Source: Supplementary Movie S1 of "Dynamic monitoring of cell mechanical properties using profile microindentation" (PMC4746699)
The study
The authors build a low-cost system that views adherent cells from the side while a glass microindenter presses on them, and use it to measure the cells' viscoelastic properties.

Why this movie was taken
It demonstrates the method on one bovine aortic endothelial cell (BAEC) with no stated drug treatment; the file path on screen also contains "HAEC" in a folder name. The cell is grown on a dextran microcarrier bead so it can be seen in profile. The movie is a recording of the LabVIEW control screen. The central grey panel is the live brightfield image (no fluorescence), with the spherical-tipped microindenter; its base is moved by a piezo controller. The red line appears to mark where brightness is read to track the indenter. Surrounding graphs include force against indentation, position traces, live line with template, deflection against time and cross-correlation. One frame per second, played five times faster; elapsed seconds are printed in the green panel. Displayed pixel size about 0.06 µm; no scale bar.

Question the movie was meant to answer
What do the indenter, the cell and the on-screen readouts do during a microindentation measurement?

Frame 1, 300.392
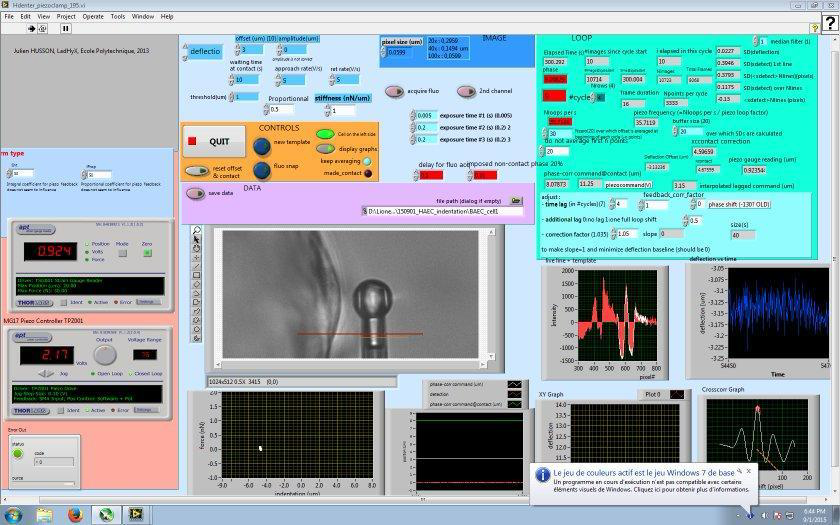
The endothelial cell is at rest and unloaded, waiting to be pressed. It adheres to the curved flank of a dextran bead, so its body appears in profile as a thin, layered bulge facing the spherical glass tip. Endothelial cells normally line blood vessels, bearing shear and stretch. In other work, their resistance to a local push comes mainly from the actomyosin cortex under the membrane, with contributions from the cytoplasm, the intermediate filaments and, for deeper pushes, the nucleus. Cortex turnover and cytosol flow make that resistance time-dependent, so a cell typically pushes back elastically at first and then relaxes.

The experiment will probe this by moving the indenter's base with the piezo while tracking the tip. A lag of the tip behind its base is bending, and bending times stiffness (set at 1 nN/µm) gives the force the cell returns.

For now a clear gap of medium separates tip and cell, and the contact indicator is dark. The force plot agrees, holding a single point near zero force at about −4.7 µm, meaning the tip is still short of the surface. Deflection jitters by several hundredths of a micrometre around −3.14 µm, probably an uncorrected offset plus tracking noise rather than cell force.

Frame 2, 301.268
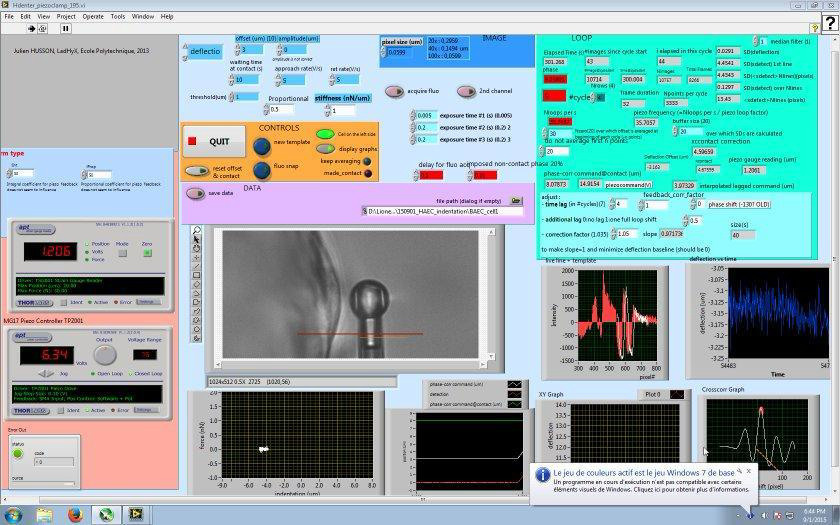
The endothelial cell is still unloaded and shows no visible change in profile, but the approach has begun: the tip is crossing the medium toward it. The lagged piezo command rises from 3.15 to 3.97 µm in about 1 s, and the sphere shifts toward the cell while a narrower gap remains.

The force trace extends as a short, flat streak from about −4.7 to −3.8 µm, staying near zero, and the contact indicator is dark. The fitted slope of 0.97 probably means the detected tip travels almost one-for-one with its base, so the indenter is not bending measurably. Neither the medium's drag nor any long membrane protrusion is resisting it detectably. This free stretch provides the zero-force baseline for judging the cortex's later response.

Deflection stays within its noise band, with at most a slight drift. The averaging light has gone off and an offset of −3.163 µm is displayed, supporting the earlier reading that the −3.14 µm level was an offset, not cell force.

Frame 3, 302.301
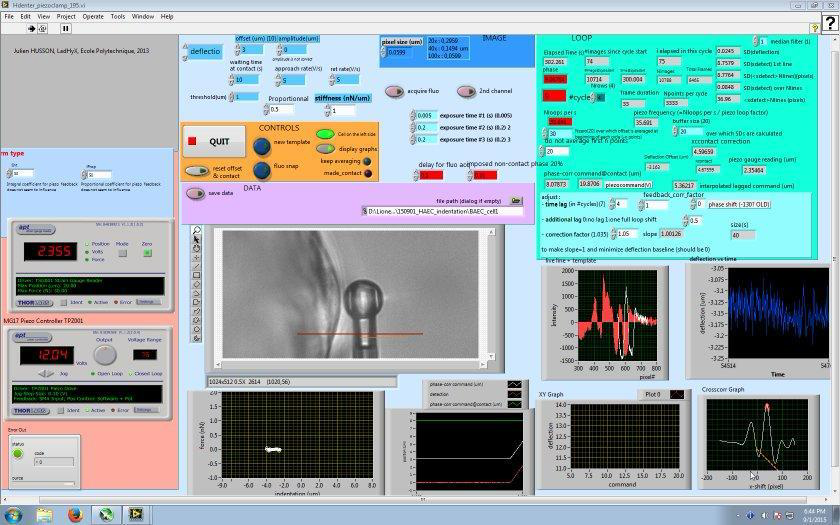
The endothelial cell remains mechanically untouched: the tip has closed more of the gap, but the cortex is not yet pushing back. The lagged command rises from 3.97 to 5.36 µm, about 1.4 µm/s and faster than the average over the previous interval, which probably included the start of the ramp. The cell's profile shows no dent or local flattening facing the sphere.

The force streak lengthens to roughly −2.5 µm at near-zero force. A strip of medium a little over 1 µm wide still separates the sphere from the flank. The displayed contact command of 8.08 µm would imply about 2.7 µm of remaining travel, so it is probably carried over from an earlier contact and does not mark the cell's undisturbed surface. The slope is now 1.00, strengthening the reading that the tip follows its base without bending.

Deflection settles about 0.03 µm lower during the approach, inside the noise band, then stops growing. Real contact should make it climb with each further step, so this is more likely imperfect lag correction or slight drag. At 1 nN/µm, the noise means a resistance below several tens of piconewtons, such as from the glycocalyx, could go unseen.

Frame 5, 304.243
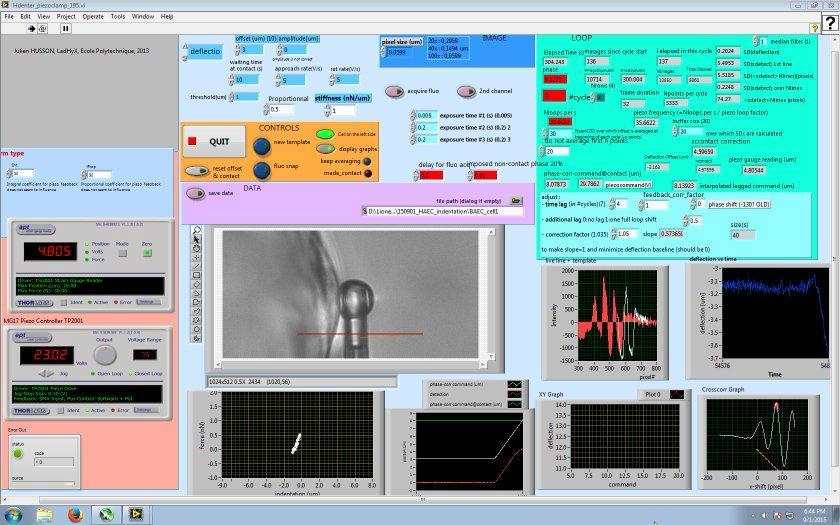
The endothelial cell is now being loaded and is pushing back. From just after 303.2 s the sphere presses on its flank, and its rim now reaches roughly 0.7 µm past the unloaded contact point, though it hides the dent itself. The base keeps advancing at about 1.4 µm/s while the tip falls behind: deflection drops from about −3.15 to −3.67 µm, and force rises to roughly 0.5 nN. The slope, now 0.57, means the tip recently advanced just over half as far as its base. The cell's apparent stiffness is therefore at least 0.8 nN/µm, comparable to the indenter, because the fit probably still includes a little free travel. Actomyosin cortex tension and displacement of cytosol probably provide this early resistance.

Just before the drop, deflection briefly moves about 0.1 µm the other way. That could be weak attraction or adhesion pulling the tip forward, but the cell's edge pattern blending with the tip's as they close could produce it too.

The contact lamp stays dark, probably because the 1 µm threshold is unmet. Force rises from about −1 µm on the indentation axis, so the axis zero, inherited from an earlier contact, probably lies about 1 µm inside the unloaded surface.

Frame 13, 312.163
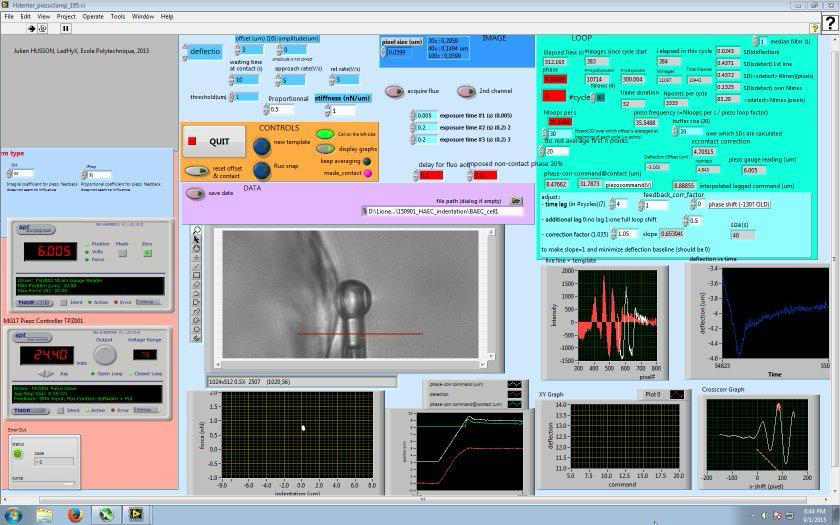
The endothelial cell has passed from loading to stress relaxation: held at a nearly constant dent, it pushes back less and less. During the final push it stiffened. The slope fell to 0.40, implying about 1.5 nN/µm, as expected when a sphere engages a growing area of cortex. The contact lamp lit, and force peaked near 1.4 nN (deflection about −4.55 µm).

The base then backed off while the tip trace stayed nearly flat, so feedback probably holds the tip, not the force. Indentation reads about 0.3 µm, but force began near −1 µm, so the true dent is probably nearer 1.3 µm; the sphere's rim indeed sits about that far inside the flank's resting outline. The flank 6 µm or more from the contact moves less than about 0.1 µm, so the dent is local and the bead is not visibly pushed aside.

Force dropped quickly to about 0.9–1.0 nN, then crept to 0.75 nN. The tip itself eased back by less than about 0.1 µm, so correction of overshoot explains only a small part of the first drop; most of it is the cell yielding. In HeLa cells, cytosol flow around a dent of this size takes only about 0.2 s (PMC13008352), so much of it may have finished during the roughly 2 s push. The slow decline more likely reflects crosslinker unbinding and actomyosin turnover. The remaining force shows that substantial tension or elasticity persists. Slopes during this hold no longer measure stiffness.

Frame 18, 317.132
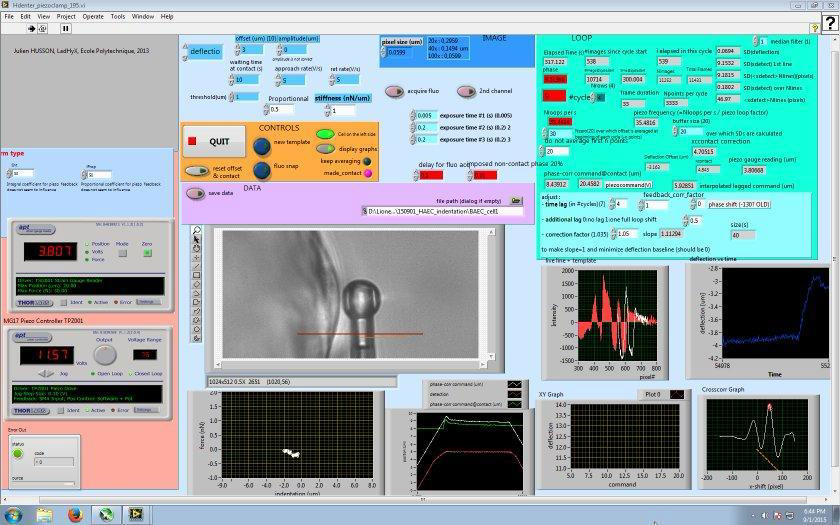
The endothelial cell has finished its hold and is being unloaded. Over the last seconds under load its force crept only from about 0.75 to 0.7 nN, so the fast relaxing processes appear largely spent, leaving cortical tension and slower network elasticity. After about 315 s the base retreats at roughly 1.4 µm/s and force falls steeply. The slope of 0.43 during this release implies about 1.3 nN/µm.

Force crosses zero near −0.2 µm, although loading began near −1 µm. The cell therefore did not recover as fast as the tip withdrew, which suggests dissipation and a briefly lingering dent, though adhesion can also shift this crossing. By the end of this interval a narrow gap is visible and the flank is back within about 0.1 µm of its resting outline, so the dent refills within a second or two.

Deflection overshoots its offset to about −2.95 µm, a pull near −0.2 nN that weakens toward −0.05 to −0.1 nN as the tip withdraws. The sphere's far edge, away from the cell, leads its base by the same 0.2 µm, so a tracking error where cell and shank meet is an unlikely cause. The cell probably clings to the glass through glycocalyx or membrane contacts that stretch and peel, although no tether is resolved. A slope of 1.11 fits a tip springing back toward its base.

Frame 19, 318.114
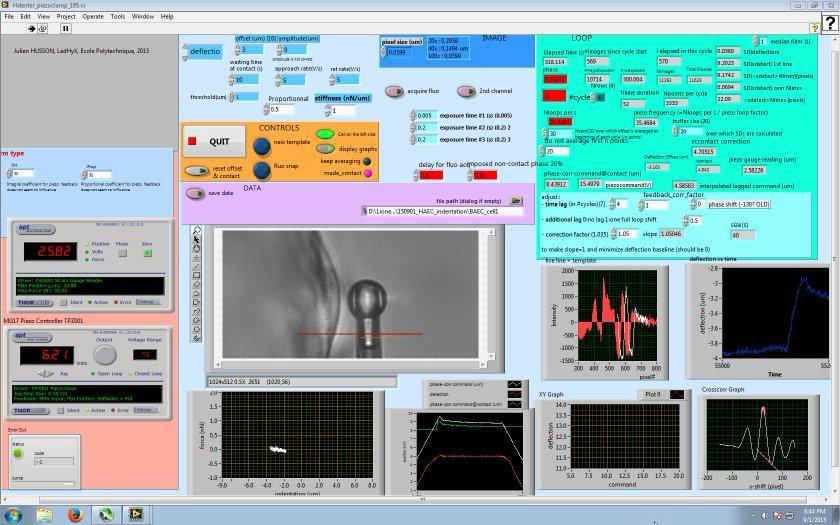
The endothelial cell has let go of the tip, and its remaining pull has faded completely. The base retreats at about 1.4 µm/s (lagged command 5.93 to 4.59 µm), and a clear gap of medium now separates the sphere from the cell. Deflection falls from roughly −3.1 to nearly −3.2 µm, so the apparent pull of 0.05–0.1 nN left at the start of this interval disappears and the trace dips slightly past its resting level. The slope of 1.05 fits a tip recovering its last bend.

Since its peak, the pull has faded over about a second and more than 1 µm of withdrawal. That would suit weak membrane or glycocalyx contacts stretching and letting go one after another, but no tether is seen spanning the gap, so adhesion remains a guess.

The cell keeps a smooth convex flank without a visible dent, now essentially at its resting position. The bulk shape has therefore recovered, probably through cortical tension and network elasticity, with any residual dent smaller than about 0.1–0.2 µm. The contact lamp stays lit despite the gap, so it is probably latched.

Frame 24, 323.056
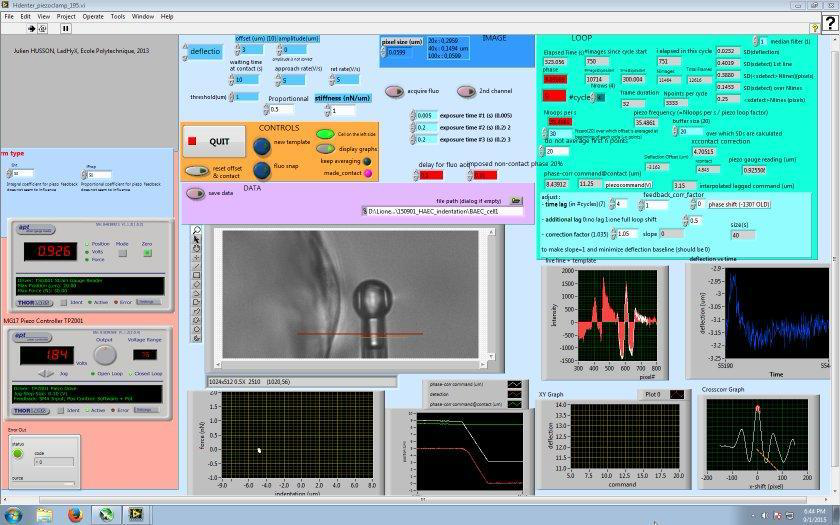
The endothelial cell is unloaded and at rest again, with no detectable link to the tip. The base completed its retreat at about 319 s (lagged command back to 3.15 µm) and has since held still, leaving a wide gap of medium. The cell's flank stays smoothly convex over these seconds, so any remaining recovery of cortex or cytoplasm is too small to see here.

Force sits near zero at about −4.8 µm, and deflection is again around −3.13 µm, close to its level before contact. This returned baseline argues against drift as the source of the push during the hold, and against a lasting tether pulling more than several tens of piconewtons.

After the earlier apparent pull, deflection dipped to about −3.17 µm, then crept back. Neither drag on a withdrawing tip nor adhesion gives that sign, so imperfect lag correction or tracking is likelier. Whether the cell regained its original stiffness would need a second indentation. The slope of 0 only reflects the stationary base.

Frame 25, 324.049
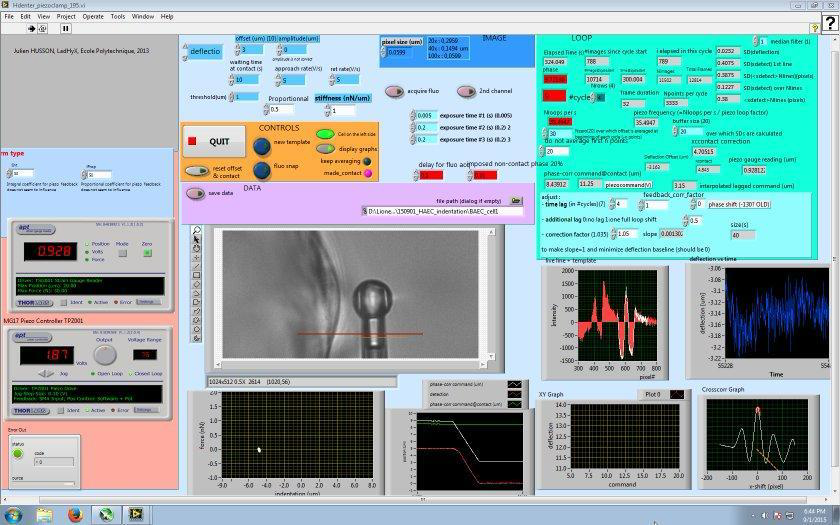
The endothelial cell stays unloaded and shows no visible change: its flank keeps the same smooth convex outline, with a wide gap of medium to the parked tip. Force remains a single cluster near zero at about −4.7 µm, the lagged command is fixed at 3.15 µm, and the slope of 0.001 only reflects the still base. Deflection holds around −3.13 to −3.14 µm; its wider-looking jitter comes from a rescaled axis, so it signals no new pull or protrusion reaching the tip.

The earlier dip to about −3.17 µm falls in the last part of the retreat and ends roughly when the base stops. I attributed it to imperfect lag correction, but a pure lag error should reverse sign between approach and retreat, and both showed a shift of about −0.03 µm. A position-dependent tracking or scaling error is therefore more likely. Cortical remodelling after the push may continue, but it is not visible here.

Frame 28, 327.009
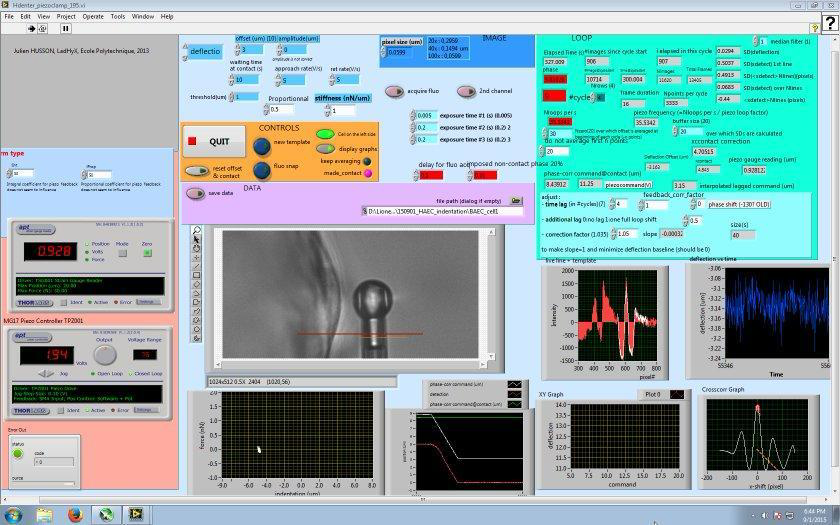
The endothelial cell remains unloaded and visibly unchanged about eight seconds after the base stopped: its flank stays smoothly convex, with the same wide gap of medium to the parked tip. Force is still one small cluster near zero at about −4.8 µm. Deflection scatters around −3.13 µm with no sustained trend, so no protrusion or lasting tether is loading the tip detectably.

This quiet stretch helps in judging the earlier responses. The resting level sits about 0.03 µm from the stored offset (−3.163 µm), a bias of only some 0.03 nN, far smaller than the roughly 0.7 nN the cell still returned late in the hold. The piezo voltage creeps from 1.87 to 1.94 while its gauge stays near 0.928, probably closed-loop compensation for piezo creep.

In other work, endothelial cells can answer a poke with calcium signals or Rho-driven cortical tightening over seconds to minutes. Neither could be read here without a calcium reporter or a second push.

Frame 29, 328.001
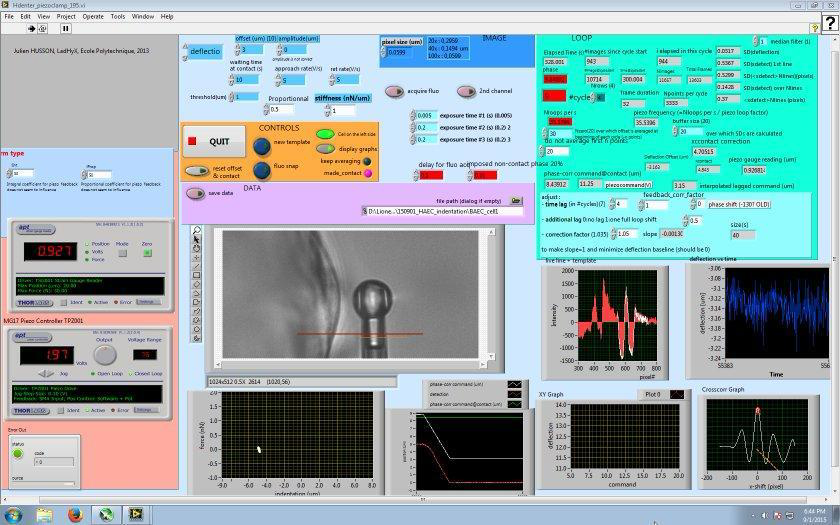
The endothelial cell remains unloaded and mechanically quiet about nine seconds after the base stopped. Its flank keeps the same convex outline to within about 0.1 µm, and the brightness pattern along the tracking line, including the stretch crossing the cell's edge, looks essentially unchanged. Any recovery of cortex or cytoplasm still under way must therefore be very small or slow. Force stays in one cluster near zero at about −4.8 µm, and deflection scatters around −3.13 to −3.14 µm with no trend, so nothing from the cell is loading the tip detectably.

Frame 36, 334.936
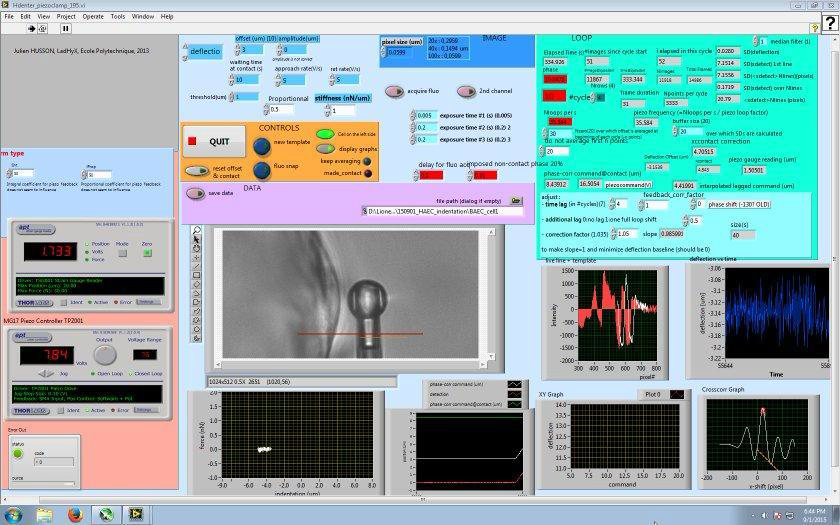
The endothelial cell is still unloaded and its flank keeps its smooth convex outline, but a second approach has begun, so its recovery from the first push can soon be tested. The new cycle is counted from about 333.3 s, and the base starts to move near 334 s, after about 15 s parked and some 17 s after the cell's last pull faded. The lagged command then rises from 3.15 to 4.42 µm as the sphere crosses the medium, leaving a clear gap. Force extends as a flat streak to about −3.6 µm and the slope is 0.99, so the cell is not detectably resisting.

The contact lamp went dark as the new cycle began, supporting the idea that it was latched. Deflection may drift slightly lower, as on the first approach; a repeat would favour position-dependent tracking error over something reaching out from the cell.

If the cortex has recovered, force should start near −1 µm again, give or take the roughly 0.1 µm by which the contact reference has moved. A later start would suggest a residual dent, while a steeper rise could mean cortical reinforcement.

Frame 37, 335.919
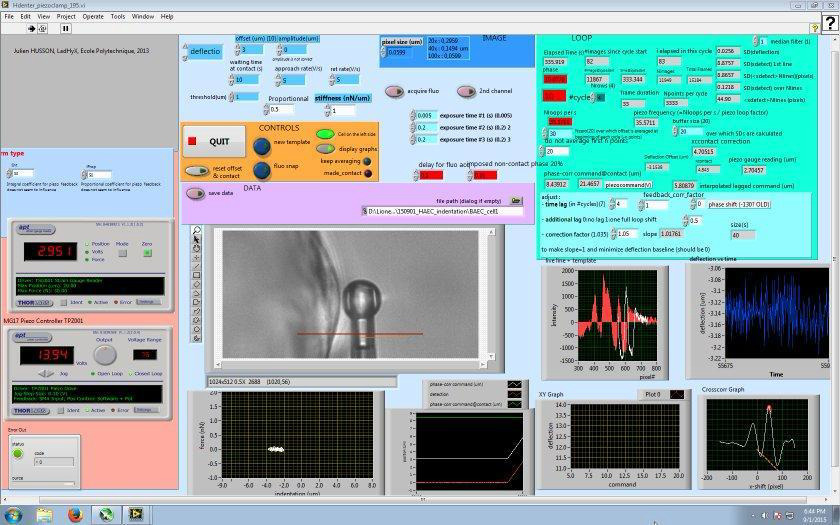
The endothelial cell is still unloaded on this second approach: the sphere now sits just off its flank, but the cortex is not yet pushing back. The lagged command rises from 4.42 to 5.81 µm, about 1.4 µm/s as on the first approach, so any difference in resistance should not come from loading speed. The slope of 1.02, flat force near zero out to about −2 µm, and dark contact lamp all fit a tip following its base through medium. Deflection stays in its noise band, with no clear pull or push, and the cell's convex outline is unchanged.

The displayed contact command is now 8.44 µm rather than 8.08, so the contact reference was updated during the first push. The force plot's rest position has shifted by only about 0.1 µm, however, from −4.7 to −4.8 µm, so onset positions should still be comparable to that precision. If the cell has recovered its shape, force should begin within about another micrometre of travel.

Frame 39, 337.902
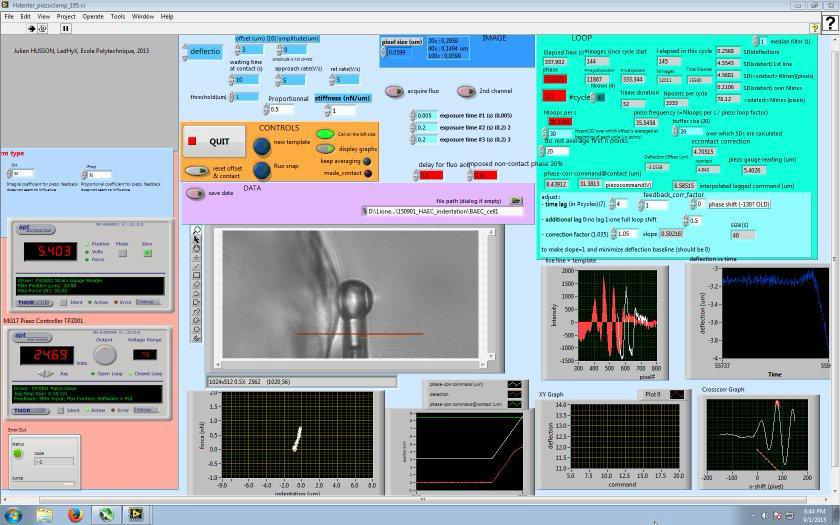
The endothelial cell is being loaded a second time and resists much as it did before, suggesting its recovery was nearly complete after about 20 s without load. Over the last 2 s the sphere reached its flank and began to lag. The lagged command rose from 5.81 to 8.59 µm, while deflection dropped steeply to nearly −3.9 µm and force reached about 0.75 nN. The first push gave about the same force, 0.75–0.8 nN, at the same base advance, so neither a large residual dent nor a clear softening or reinforcement of cortex and cytoplasm is evident. Force rises from near −0.9 µm, close to the first onset once the 0.1 µm shift in reference is allowed for. The slope of 0.50 implies roughly 1 nN/µm, between the first push's early 0.8 and later 1.5. The contact lamp is still dark, consistent with the 1 µm threshold being unmet.

Deflection again moved about 0.1 µm the other way just before the drop. Its return suits either brief attraction or optical overlap; the growing side peak in the cross-correlation makes overlap plausible, so adhesion remains unproven.

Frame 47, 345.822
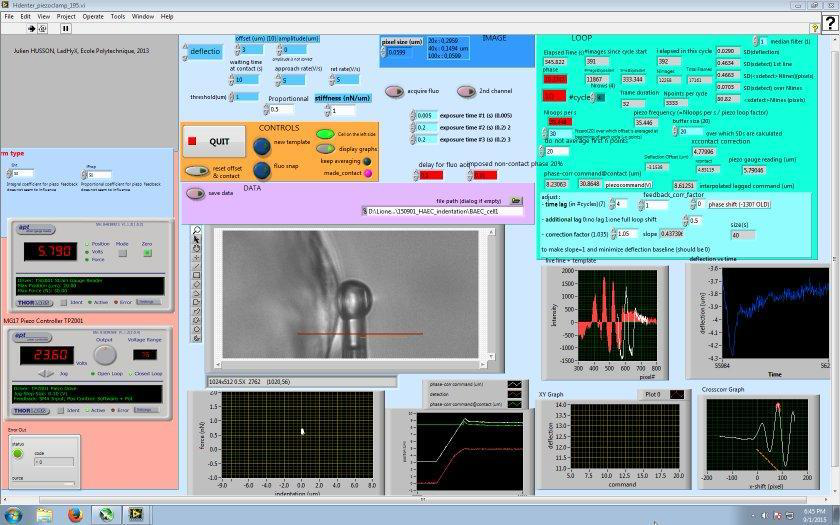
The endothelial cell has moved into stress relaxation again, after a slightly lighter push. The contact lamp lit and deflection bottomed near −4.28 µm, about 1.1 nN against 1.4 nN before. The late-loading slope of 0.42 implies about 1.4 nN/µm, close to the earlier 1.5. The base stopped about 0.3 µm shorter and the dent is a little shallower, roughly 1.2 µm, so the lower peak probably reflects less controller overshoot rather than a softer cortex.

Force fell to about 0.8 nN within a couple of seconds, then crept to roughly 0.6 nN. That leaves slightly over half the peak about 7 s later, as in the first hold. The base eased back by about 0.13 µm during the creep while the tip trace stayed nearly flat, so the cell itself is yielding. A similar fractional decay suggests its viscoelastic machinery reset between pushes; the tip moved back by less than 0.1 µm, so overshoot correction adds only a little to the fast part.

The displayed contact command slides from 8.44 to 8.23 µm during this hold, so its earlier change was probably feedback updating, not a shifted cell surface.

